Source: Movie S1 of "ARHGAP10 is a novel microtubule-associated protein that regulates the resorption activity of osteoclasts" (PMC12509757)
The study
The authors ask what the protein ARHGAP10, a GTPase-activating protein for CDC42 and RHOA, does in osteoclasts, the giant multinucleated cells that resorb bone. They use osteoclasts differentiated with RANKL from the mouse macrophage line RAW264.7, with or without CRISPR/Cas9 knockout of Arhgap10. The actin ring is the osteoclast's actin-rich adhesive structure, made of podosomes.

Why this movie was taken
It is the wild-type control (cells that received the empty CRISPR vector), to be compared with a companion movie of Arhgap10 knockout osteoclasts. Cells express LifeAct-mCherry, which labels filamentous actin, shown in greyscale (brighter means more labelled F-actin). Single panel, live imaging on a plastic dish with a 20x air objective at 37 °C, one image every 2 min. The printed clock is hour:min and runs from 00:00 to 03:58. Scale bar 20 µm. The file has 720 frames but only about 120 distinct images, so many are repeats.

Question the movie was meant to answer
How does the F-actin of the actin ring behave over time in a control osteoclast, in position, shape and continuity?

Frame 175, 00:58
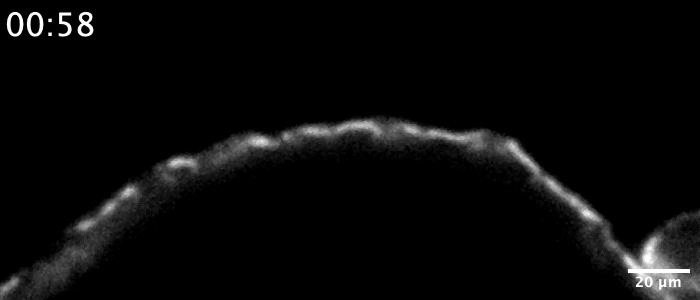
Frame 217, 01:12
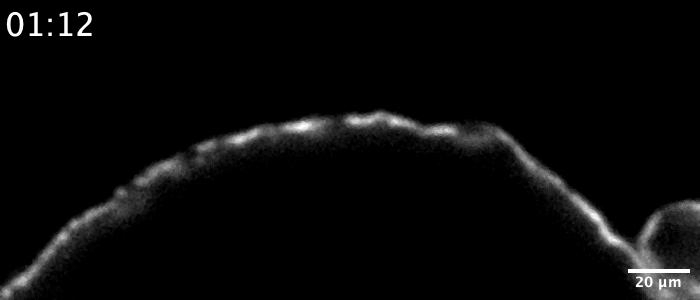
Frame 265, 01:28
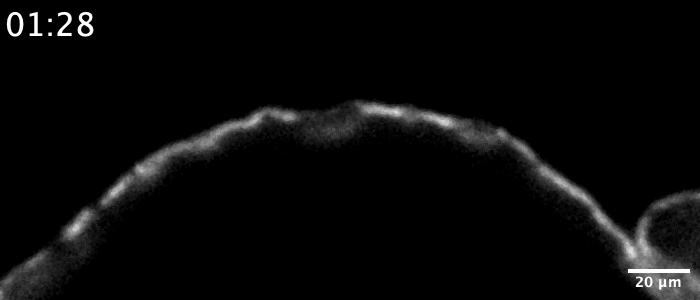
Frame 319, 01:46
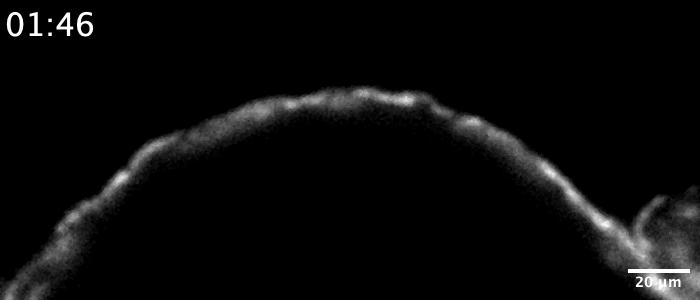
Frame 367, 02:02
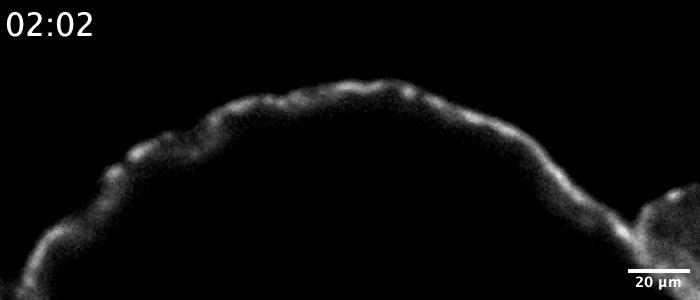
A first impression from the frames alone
A straight, stationary flank belt loses its corner just before this side starts to spread. Seen: from about 00:58 to 01:34 the flank is an almost straight, narrow F-actin line between a blunt corner at the crest's edge and the neighbour contact. It hardly advances. At 01:42 it breaks with an inward step. By 01:46-01:54 the corner is gone and the flank bows outward as part of a smooth dome. Its net advance follows. Established: adherent edges held between strong adhesions under line tension become straight or concave, and release makes them bow out. Inference: the flank may have been held back by a taut actomyosin segment anchored at the corner and contact. Loss of that anchor could gate the change of spreading side that the notes leave unexplained.

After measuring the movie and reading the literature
Stalled osteoclast flank restarts as its corner flattens
In the one control osteoclast filmed, one side of the actin ring stood still for about 50 minutes, then crept and finally spread at full speed while the corner beside it flattened, but it moved out nearly parallel to itself with no sign of a taut belt snapping free.

First, what cannot be tested: whether the belt is under tension. There is no myosin or adhesion marker, no cut, and only one flank in one control cell. The only other movie is a knockout.

What is seen. In this cell the right-hand flank of the actin ring stands still while the crest advances. It moves at about -0.6 µm/h until about 50 min, creeps at about 3.3 µm/h, and runs at about 11.5 µm/h after about 130 min. The late speed-up appears at every threshold, near 126-132 min; the first small change does not appear at the highest threshold in a second measurement. So the stall is real, but earlier than the quoted 00:58-01:34, when the flank already creeps.

The corner flattens too, from about 33°, starting near 60 min and well before the break at 01:42. When it finishes depends on the measure: 98 min in flank coordinates, 170 min in fixed windows. Much of the flattening comes before the fast advance, but complete loss before it is not established.

The proposed release is not supported. The flank kept its slope (-40° to -44°) while the crest side rotated from -2° to -22°. The crest shoulder paused while the central crest ran ahead. The flank was slightly convex while stalled and slightly concave at 100-150 min, then moved nearly parallel to itself. The 01:42 break was one of many and no jump followed. The neighbour contact was no fixed anchor: it slid about 15 µm along the still flank in 96 min. One measurement favours the reader: the flank bows out by about 2 µm at 144-152 min, but 40 min after the break.

The knockout movie, given the same fit, is mixed. One stretch sets off at about 58 min with its corner at its sharpest, about 44°; the stretch on the other side speeds up while that corner falls. It shows stall and restart again (1 of 1), but neither reproduces nor cleanly refutes the corner step.

Best reading, partly inferred (about 60%): ring stretches stall and restart under local conditions not visible here, and a corner marks the border between moving and stalled stretches. Local arrest of a ring that expands elsewhere is already published for patterned adhesion and blocked rings (PMC3230604). What is left as new is the time course of one event. The source paper measures only 2-min overlap; Fig. 4 appears to show this cell without comment, and Figs 3, 5 and 6 do not show this experiment.

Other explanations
1. Taut actomyosin belt held at corner and contact, let go by corner loss (about 7%). For: nearly straight line; fast advance follows much of the flattening; sagitta rises by about 2 µm at 144-152 min, a possible late bowing. Against: that is 40 min after the quoted break; the flank was convex, not concave, while stalled; no jump; many earlier breaks did not free it; the right-hand end was not fixed, since the contact slid about 15 µm along it (57.7 to 42.6 µm, 0-96 min). Decisive tests (cutting, myosin marker) cannot be run.
2. Neighbour contact sets stall and restart (about 15%). For: the contact slid at about 9.5 µm/h and stopped at about 95-100 min as the flank gained speed. Against: two moving edges crossing give the same path; the stall reached tens of µm from the contact.
3. Corner curvature itself slows the edge and levelling restores motion (about 10%). For: concavity correlates weakly with advance over the next 30 min in both movies (0.12-0.17); KO left stretch accelerates as its corner falls. Against: weak, samples not independent; KO right stretch moves at peak corner angle.
4. Drift, bleaching or threshold (about 3%). Against: flank still while crest and neighbour move; fast restart found at all thresholds; dimming (606 to 380) would bias the edge inward.
Other or unknown: about 5%.

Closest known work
Nearest: PMC3230604 (opened at passages). Live osteoclast sealing zones on patterned glass are arrested locally at non-adhesive barriers while the rest of the same ring keeps expanding; arrest also occurs on meeting another sealing zone or the cell edge; arrested parts are more stable; barriers are rarely bypassed. Same: local stall beside a moving stretch. Different: patterned barriers, 1-3 µm/min rather than about 10 µm/h. Left as new: only the time course of one flank and corner on unpatterned plastic, and a neighbour contact sliding along the still flank.
PMC8639228 (opened at passages): same lab, Tubb6 KO; belt overlap over 3 min; no local edge geometry in the passages read.
PMC10482382 (opened at passages): concave fronts form actin cables, convex fronts crawl, in epithelial colonies; related to the tension idea, but not osteoclasts, and this flank is not concave while stalled.
PMC5550915 (abstract only): actin at osteoclast contacts in RAW264.7 cells.

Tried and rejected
Jump or outward bowing after the 01:42 break: none. That break as a unique event: rejected. Curvature as a strong predictor of advance: only 0.12-0.17. Narrow F-actin line lost before advance: width and peak change little until after 150 min. First vertex tracker: spoiled by the scale bar early and by jumps onto the neighbour late; its early 5 µm bow is an artefact. Single-hinge onsets: unstable. KO as a clean counter-example: withdrawn after applying the same fit. Claim that the corner is fully gone before fast advance: withdrawn, since the end is 98 or 170 min depending on the window.

